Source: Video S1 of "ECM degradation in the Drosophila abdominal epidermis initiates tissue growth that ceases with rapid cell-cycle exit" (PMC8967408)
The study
The authors use live imaging, cell tracking, laser cuts and simulations to ask how histoblasts, small nests of progenitor cells that form the adult abdominal epidermis, grow in the pupa among the larval epidermal cells.

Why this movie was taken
It is part of the basic description of histoblast proliferation before 16 h after puparium formation (hAPF). It joins example clips, with title cards. First, histoblasts expressing nuclear GFP (nls::GFP), about 0-4 hAPF. Then FUCCI cell-cycle markers around head eversion: GFP-E2F1 (green; alone marks G1) and RFP-CycB (probably shown in magenta; both markers together indicate G2/M). Animals were imaged through the cuticle by confocal, one stack every 5 min. High laser power was needed, so RFP-CycB bleaches quickly; the animal's movements also prevent tracking of cells in the FUCCI clip. The clock reads hAPF. Scale bar length is not stated for this movie (50 µm in the related figure). The source of the broad magenta areas is not stated.

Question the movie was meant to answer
Do histoblasts divide during these periods, when and how often, and what do their cell-cycle markers show?

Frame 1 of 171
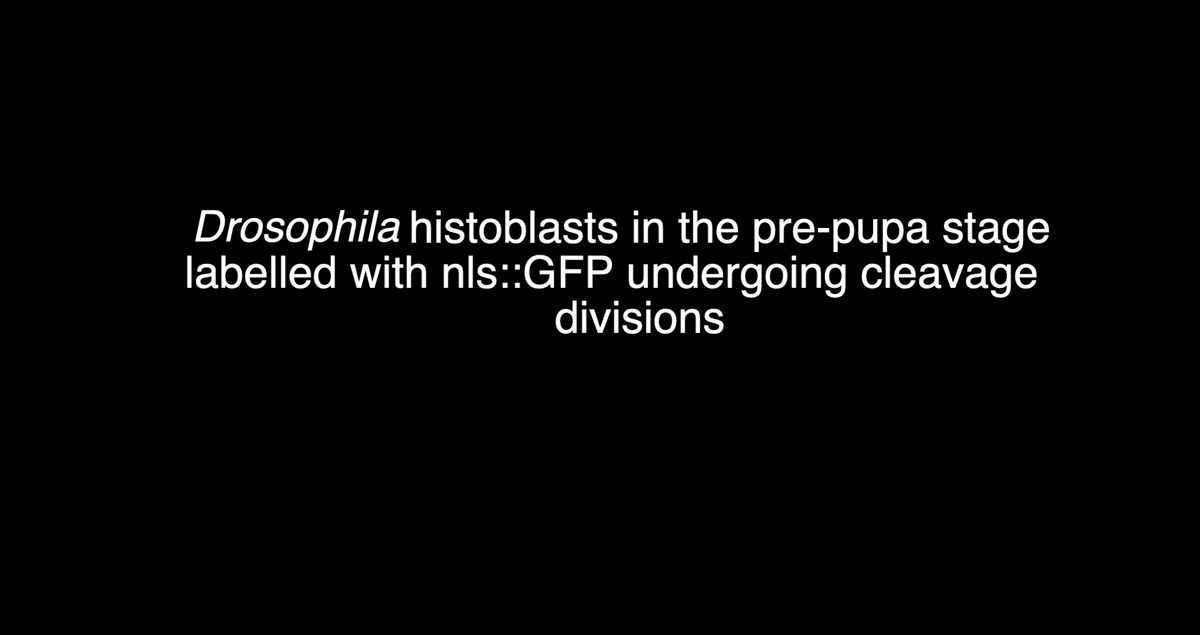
The abdominal epidermis at this stage holds two populations: large, polyploid larval epidermal cells that no longer divide, and small nests of diploid histoblasts embedded in the same sheet, which will build the adult epidermis. From other work, histoblasts are set aside in the embryo, enlarge through larval life without dividing, and wait in G2. Around pupariation, an ecdysone pulse induces the phosphatase String (Cdc25), which activates Cdk1 and releases them into mitosis. Because they have already stockpiled cytoplasm and Cyclin E, they can then divide quickly with little growth between rounds, so cells get smaller while the nest hardly expands. Such divisions are called cleavage divisions, by analogy with the early embryo. Only later do nests spread and replace the larval cells.

The first clip tests when and how often this happens at about 0–4 hAPF. The nls::GFP reporter fills interphase nuclei; it should disperse when the nuclear barrier breaks down in mitosis and gather again in two daughter nuclei, so each division can be counted.

This frame is only a title card announcing prepupal histoblasts in cleavage divisions. No cells are visible yet, so whether the nest is still arrested or already dividing cannot be judged.

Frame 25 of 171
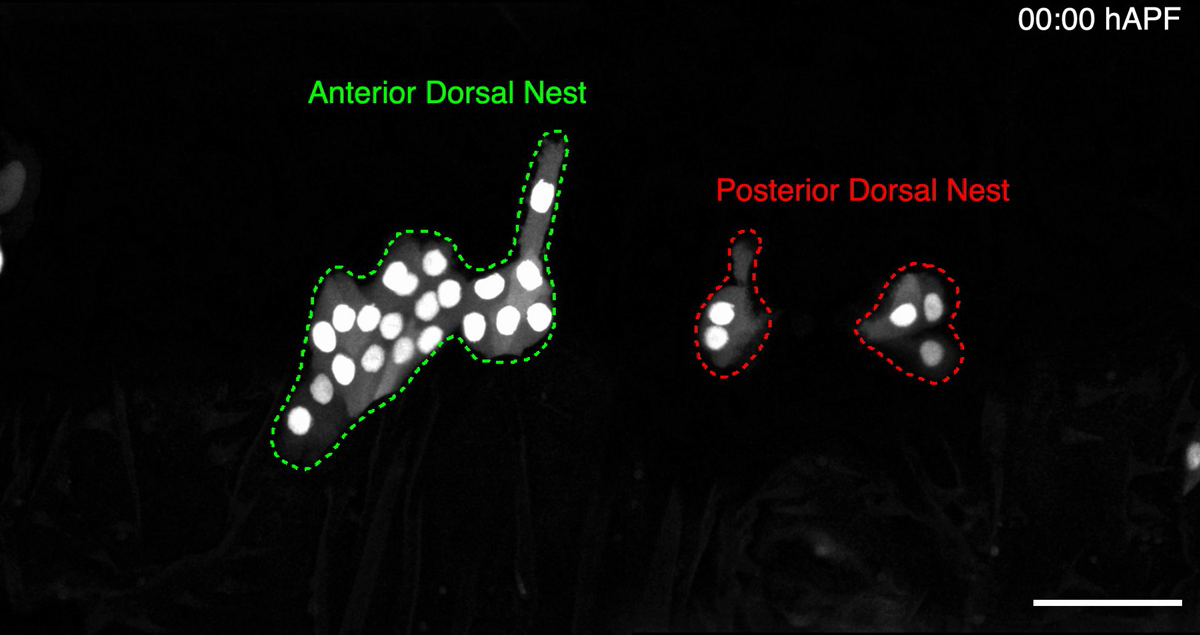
At puparium formation the histoblasts are still almost all in interphase. In nearly every cell nls::GFP is concentrated in an intact, rounded nucleus, with weaker signal filling the cytoplasm, and no separating daughter pairs are obvious. This fits cells poised in G2 before String is induced, but nls::GFP cannot tell G2 from G1. One touching pair of nuclei in the anterior nest could be overlapping neighbours or recent sisters; a still frame cannot decide.

This gives the starting count: about 20 nuclei in the anterior dorsal nest and about five in the posterior one, which lies in two separate clusters. The cells are large, with wide cytoplasm between nuclei and some long extensions, as expected of cells that enlarged without dividing. That cytoplasm is the reserve cleavage divisions would partition. Larval cells are probably present in the dark area around and between the nests, but mostly unlabelled. Brightness differences between nuclei probably reflect expression level or depth, rather than cell-cycle phase.

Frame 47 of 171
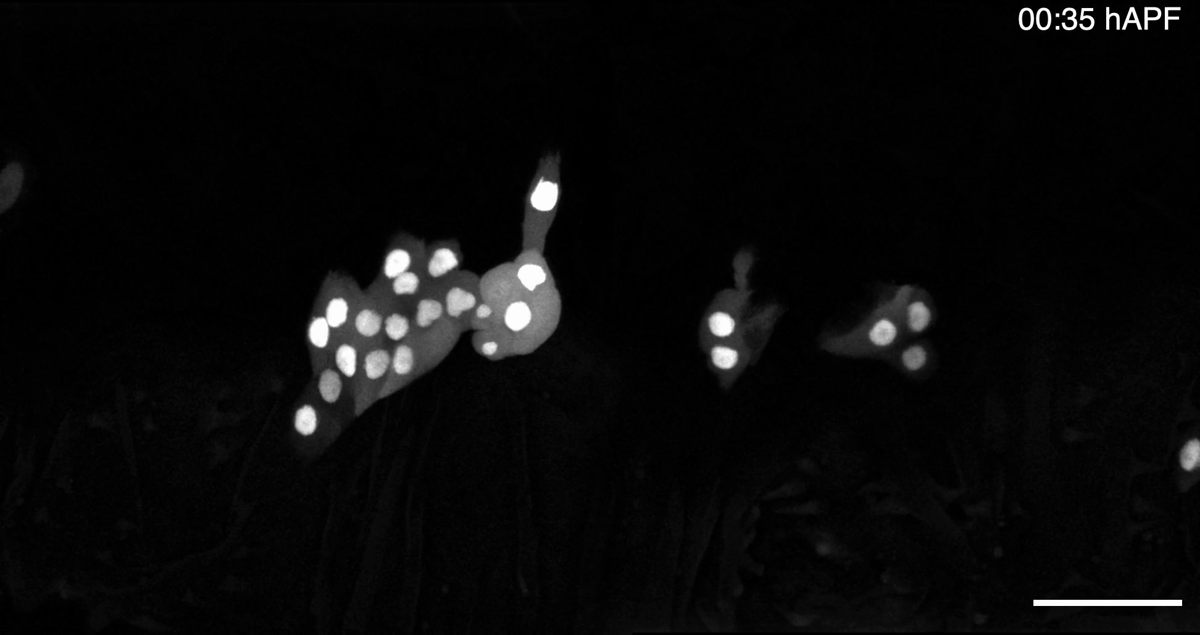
The first anterior histoblasts have left G2 arrest and entered mitosis. Between 00:15 and 00:35 hAPF, several cells in the lobe facing the posterior nest lose their bright nuclei, while their cytoplasm becomes uniformly brighter and the lobe rounds up. The nuclear barrier has broken down and released nls::GFP, and the cells are probably rounding as cortical tension rises. Two small nuclei beside a notch in the lobe's edge are probably sisters reforming in telophase, so one cell may already be dividing. A cell on the lower edge of the main cluster has also lost its nucleus, and several neighbours now have lobed nuclei, possibly in prophase.

Entry is clustered but not synchronous, as expected if each cell reaches its Cdk1 threshold, probably through String, at a slightly different time. All five posterior nuclei remain intact, so that nest lags. The touching pair separated without dispersal and was probably overlapping neighbours, making the starting anterior count 21.

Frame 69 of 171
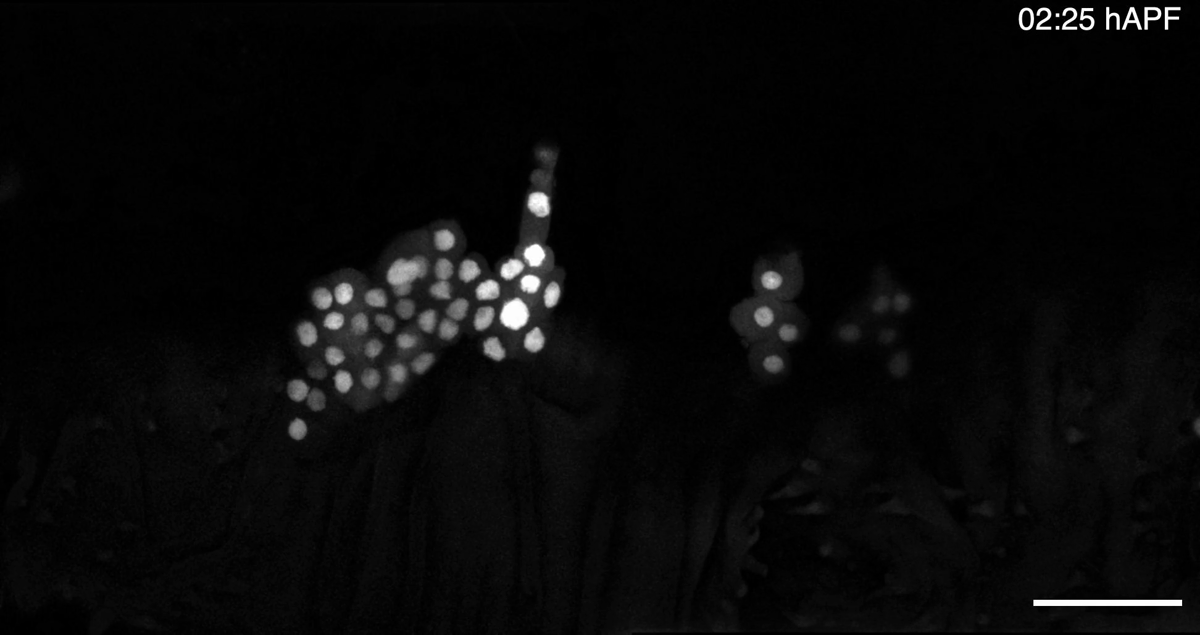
Nearly every histoblast has now completed its first division, so the nest is splitting stored cytoplasm rather than growing. The anterior count rises from 21 to about 40, with smaller, closely packed nuclei and little change in nest area. Mitosis passes from the lobe into the main cluster (00:40–00:50) and then to the far edge (01:15–01:35), where cells swell together and lose nuclear GFP. Nuclei have re-formed there by 01:50. The posterior nest overlaps the end of this sequence. Two cells of its farther cluster lose nuclear GFP at 01:10–01:20 and both cells of its nearer cluster between 01:25 and 01:45. Its count goes from five to nine by 02:05, because one nucleus in the farther cluster stays whole.

The order could reflect graded sensitivity to ecdysone, uneven String induction or signalling between neighbours; this clip cannot distinguish them. The farther posterior cells entering before the nearer ones argues against one wave spreading outward from the lobe. The elongated stalk cell divides along its long axis, as expected if its shape orients the spindle.

One large nucleus in the lobe, one at the main cluster's edge and the undivided posterior one have not dispersed by 02:25, so entry is delayed or absent in a few cells. The others are nearly all in interphase, presumably replicating DNA for round two, which nls::GFP cannot show.

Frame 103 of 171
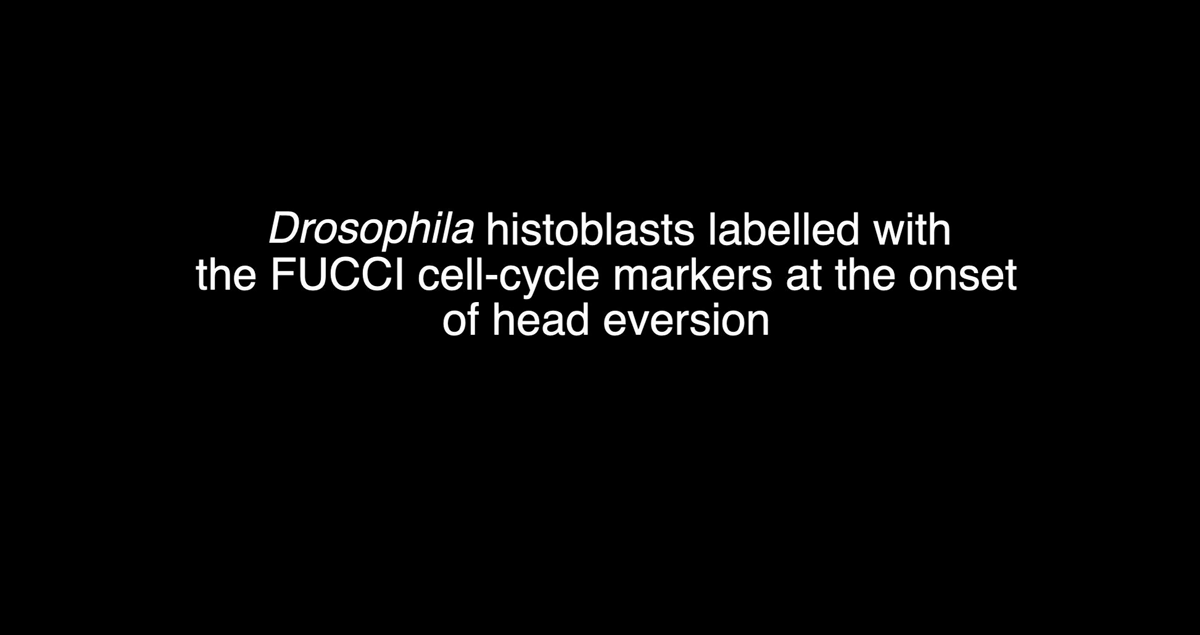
The anterior histoblasts have begun a second division before 4 hAPF, again starting in the lobe. Lobe and stalk cells lose nuclear GFP from about 02:55, many are in mitosis at 03:20, and by 03:50 small paired nuclei have re-formed. Lobe and stalk nuclei rise from about 12 to 20 while the nest outline barely changes. Single lobe and stalk cells take about 2.5–3 h from losing nuclear GFP in round one to losing it again, close to the 2.5 h prepupal cycle reported earlier (PMC2672598). That leaves little time for growth. In that work, stored Cyclin E carries the cells almost straight from mitosis into S phase. The main cluster is only partly through this round. The posterior nest gains no new nuclei, and its undivided nucleus still has not dispersed.

The large nucleus at the main cluster's edge disperses at 02:40–02:45 and the large lobe nucleus at 03:20–03:25, each followed by smaller nuclei. Their first division therefore comes 2–3 h after that of most neighbours, delayed rather than skipped.

The title card now moves to head eversion. FUCCI can test cycle phase directly: E2F1 is destroyed in S phase, and CycB from mitosis through G1.

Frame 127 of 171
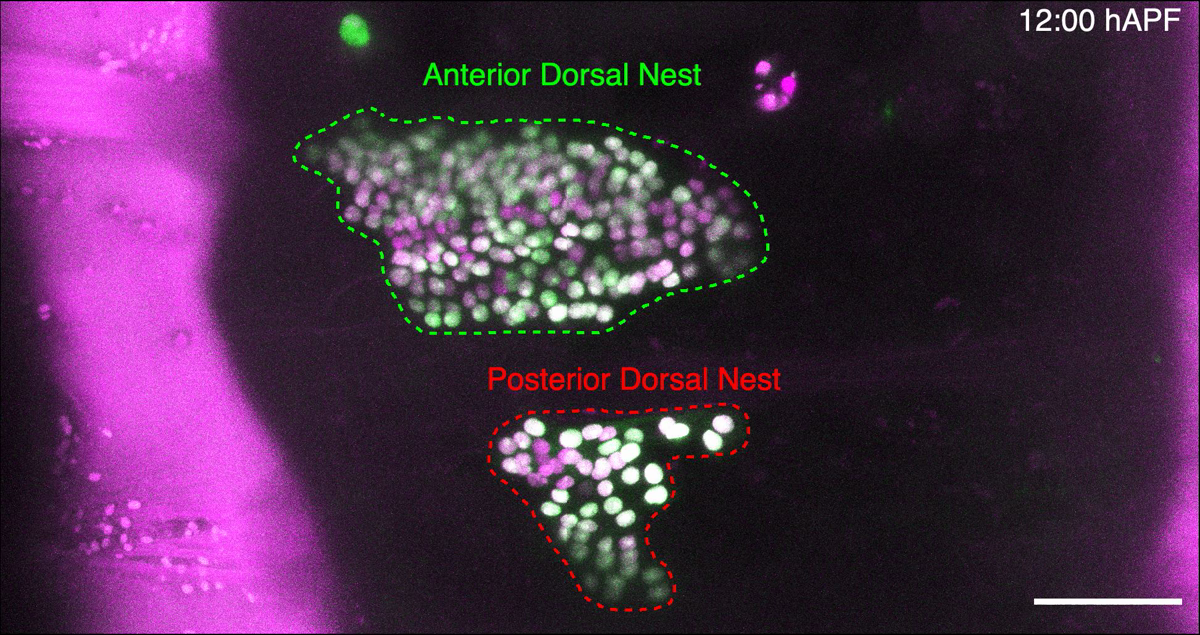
By 12 hAPF, the histoblasts are mostly in G2 or early mitosis. Most nuclei carry both GFP-E2F1 and RFP-CycB, and no clear GFP-only class is visible in the nests. In the same study's FUCCI clip of the expansion stage (18–22 hAPF), by contrast, such G1-like nuclei stand out and make up roughly a tenth to a fifth. That argues against a nest resting in G1, although one time point cannot distinguish a G2 pause from rapid cycling with very short G1. A minority, very roughly a sixth, is dominated by RFP-CycB, as expected for S phase, when E2F1 is destroyed. These nuclei lie in groups of neighbours in both nests. The cells are therefore no longer in step across a nest, but neighbours tend to share a phase. Earlier work likewise describes divisions in random clusters once the prepupal cycles end (PMC2672598).

The nests now hold very roughly 150–200 anterior and about 50 posterior nuclei, small and crowded. Compared with 21 and five at the start of the first clip, that fits about three rounds of cleavage division, the number reported for 1–8 hAPF (PMC2672598). It is only an estimate, since this is a separate recording and the intervening 8 h are not shown.

A larger nucleus outside the anterior nest carries GFP-E2F1 with little RFP-CycB. It could be a polyploid larval epidermal cell, but no other larval cell around the nests shows this signal, so its identity stays open.

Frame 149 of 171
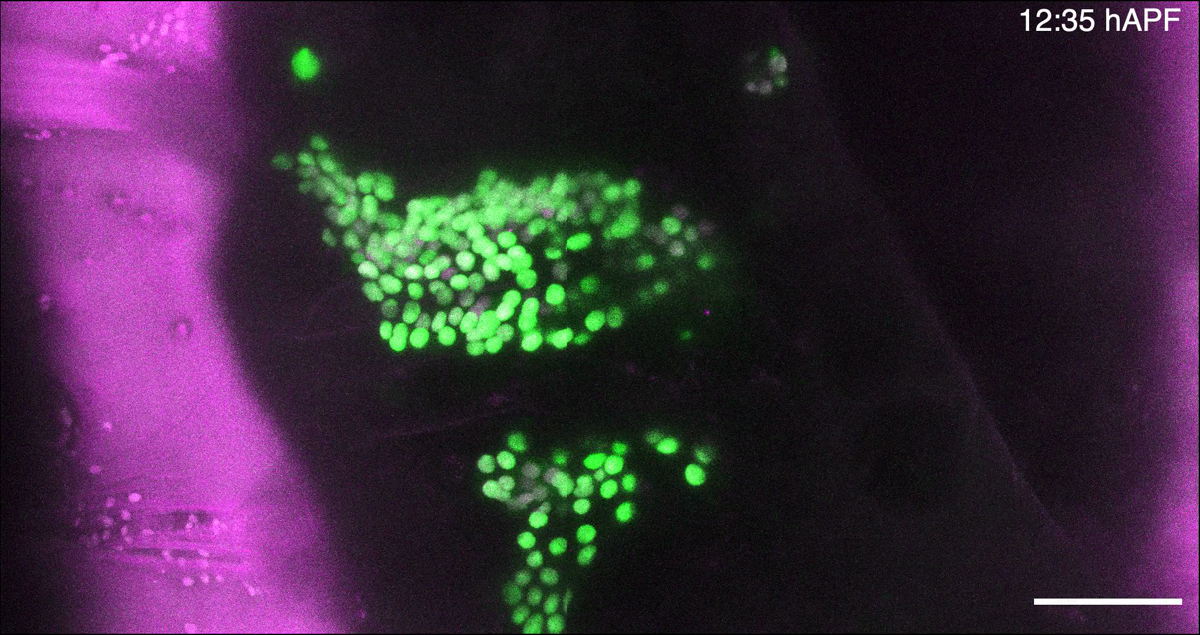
The histoblasts probably remain mostly in S or G2, despite looking like a nest that has switched to G1. RFP-CycB fades to a little over half in the nuclei within 35 min, leaving GFP-E2F1 dominant. A mass exit from mitosis would destroy CycB too, but it should give paired sister nuclei and roughly double the counts, and I see neither. Photobleaching explains the loss better: the broad signal in the same channel, which is unlikely to follow the histoblast cycle, also fades, by up to a fifth. GFP-only nuclei can therefore no longer be called G1.

GFP-E2F1 is more informative. It brightens in most nuclei, by about a quarter, while a few stay weak, including a group in the posterior nest, consistent with continuing S phase. The rise would fit cells leaving S phase and re-accumulating E2F1 in G2. The large nucleus outside the nest also dims and recovers over these minutes, so focus could contribute.

Both nests and that large nucleus shift while the broad signal stays in place. The epidermis is probably moving beneath the pupal case as muscles contract around head eversion. Two small clusters of rounded, RFP-rich bodies also pass beyond the anterior nest, moving much faster than it; they could be other tissue on the moving body wall or cells carried in the body fluid. Gaps at one end of the anterior nest may be nuclei leaving focus; mitosis there cannot be excluded.

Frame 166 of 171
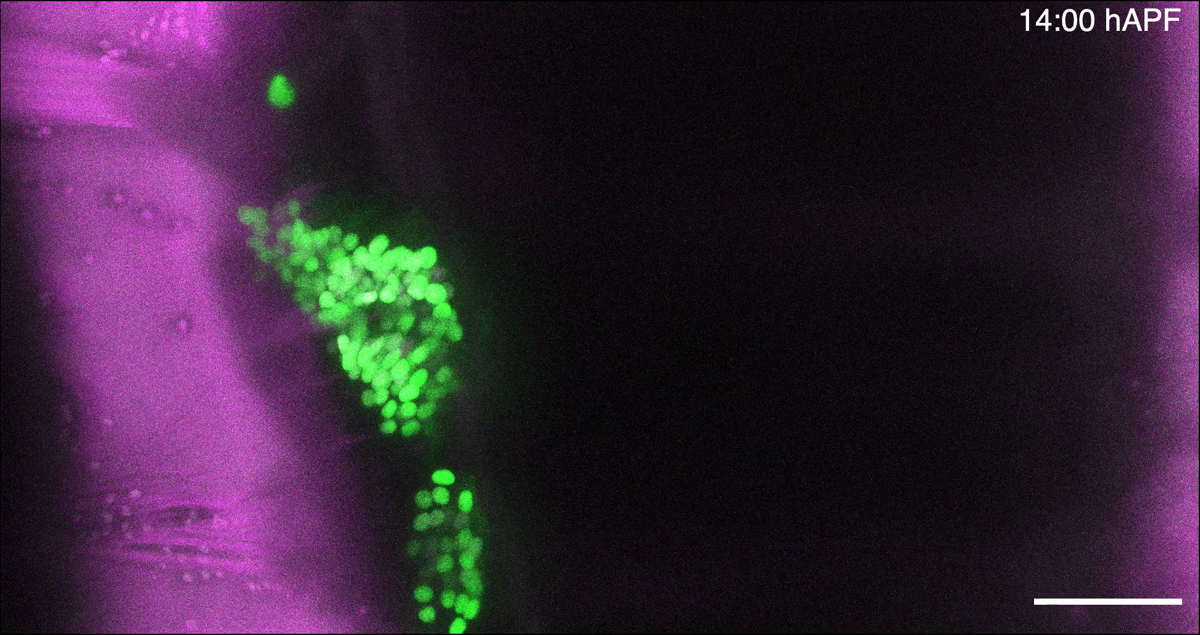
The histoblast nests are carried and tilted as the abdomen reshapes around head eversion; they are probably not shrinking. The far end of the anterior nest sweeps inward behind the receding contour of the body wall, fastest after 13:35, while the opposite tip and the large nucleus outside the nest shift far less. Nuclei crowd and narrow along that contour, as expected of a sheet curving out of view; the perfectly straight edge across the nests at 13:35–13:40 is only a join between image tiles. The abdomen is probably contracting and pulling away from the pupal case, whose presumed signal stays fixed, though some true compression is possible. Fewer visible nuclei therefore need not mean cell death.

The gaps noted earlier have largely filled by 12:55, so those nuclei had probably been out of focus.

GFP-E2F1 persists in most nuclei, with no clear wave of loss or sister pairs, so the cells are probably mostly in G2, though bleached RFP-CycB cannot exclude G1. At least one nucleus keeps RFP-CycB with weak E2F1 from 12:35 to about 13:30, consistent with S phase lasting nearly an hour or more. Isolated divisions could be missed in this motion.

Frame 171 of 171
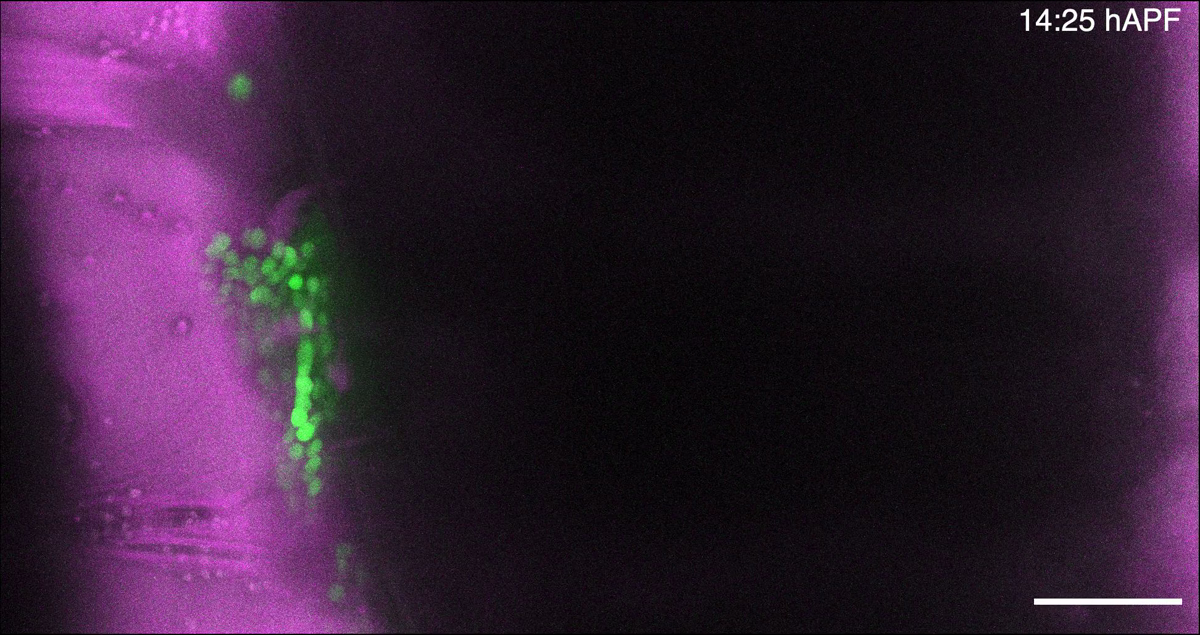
The abdomen keeps pulling away from the presumed pupal case, turning the anterior histoblast nest almost edge-on. Its broad face collapses steadily into a narrow file of overlapping nuclei, while the nest's lower tip and the posterior nest move posteriorly and mostly leave view. The large GFP-E2F1 nucleus outside the nest hardly moves until 14:20 and shifts clearly only in the last 5 min, so for most of this time the sheet is swinging or deforming rather than moving as one piece.

GFP-E2F1 dims across much of both nests, but this is probably not mass entry into S phase. Loss follows position, the edge-on file stays bright, and the large nucleus also blurs and dims by 14:25, all pointing to tissue leaving focus. I see no clear mitoses, though few could be recognised now.

Overall, the movie directly shows one prepupal division and part of a second. The FUCCI clip adds a mostly S/G2 population around 12 hAPF, not in step across the nest and with no clear G1 class before bleaching, but it cannot measure later cycle length.

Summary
Histoblasts enter the prepupa as large, undivided cells and then split their stored cytoplasm into many smaller cells. From other work, they wait in G2 until ecdysone induces String, which activates Cdk1 (PMC2672598). In the first clip, the anterior nest starts with 21 nuclei and the posterior nest with five. Mitosis begins in the anterior lobe by 00:20–00:35 hAPF, fills the main cluster at 00:40–00:50 and reaches the far edge at 01:15–01:35. The posterior nest overlaps this, between about 01:10 and 02:05. By 02:25 the counts are about 40 and nine, with little change in nest area. The lobe divides again from about 02:55 to 03:50. In the second clip, a different animal at about 12 hAPF has roughly 150–200 anterior and about 50 posterior nuclei. Most carry both FUCCI markers; those dominated by RFP-CycB lie in groups. By 14:25, abdominal movement around head eversion has turned the anterior nest nearly edge-on.

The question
The movie answers it partly. Histoblasts clearly divide before 4 hAPF. Nuclear GFP disperses (frame 47), counts nearly double (frame 69), and a second round is under way before the first clip ends, shortly before frame 103. Lobe and stalk cells take about 2.5–3 h between rounds; the main cluster has only partly finished its second, and the posterior nest shows no second round. Around head eversion, FUCCI shows mainly S/G2 cells, with early mitosis possible and no clear GFP-only (G1-like) class in the nests before bleaching (frame 127). RFP-CycB bleaching by frame 149 and tissue movement by frame 171 prevent measurement of division rate or of any later G1 fraction. I saw no clear mitoses in that clip, but they cannot be excluded.

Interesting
1. Mitosis starts in the same lobe in both rounds, and the posterior nest lags. Within the posterior nest, the cluster farther from the lobe divides first, which does not fit one wave spreading from the lobe. Each cell may carry its own timer, set by String or ecdysone sensitivity, or neighbours may signal locally. The order is clear here, but in one animal. Image more animals with a String reporter, then induce String in single-cell clones and see whether neighbours advance.

2. Two large anterior nuclei, at the main cluster's edge and in the lobe, disperse only at about 02:40–03:25, around when others are starting round two, and one posterior nucleus never disperses before the clip ends. They may need longer to reach the Cdk1 threshold, or hold extra DNA. I am fairly sure of the delay but not the cause. Measure DNA content and track lineages to 16 hAPF.

3. At 12:00 hAPF, nuclei with strong RFP-CycB and weak GFP-E2F1 sit next to each other in both nests more often than chance would give (frame 127). Neighbours may be recent relatives that still share a cycle time, or may be held or released by a local signal. The grouping is clear at that time point, but in one animal, and bleaching hides what follows. Test with marked clones and a CycB reporter that bleaches less.

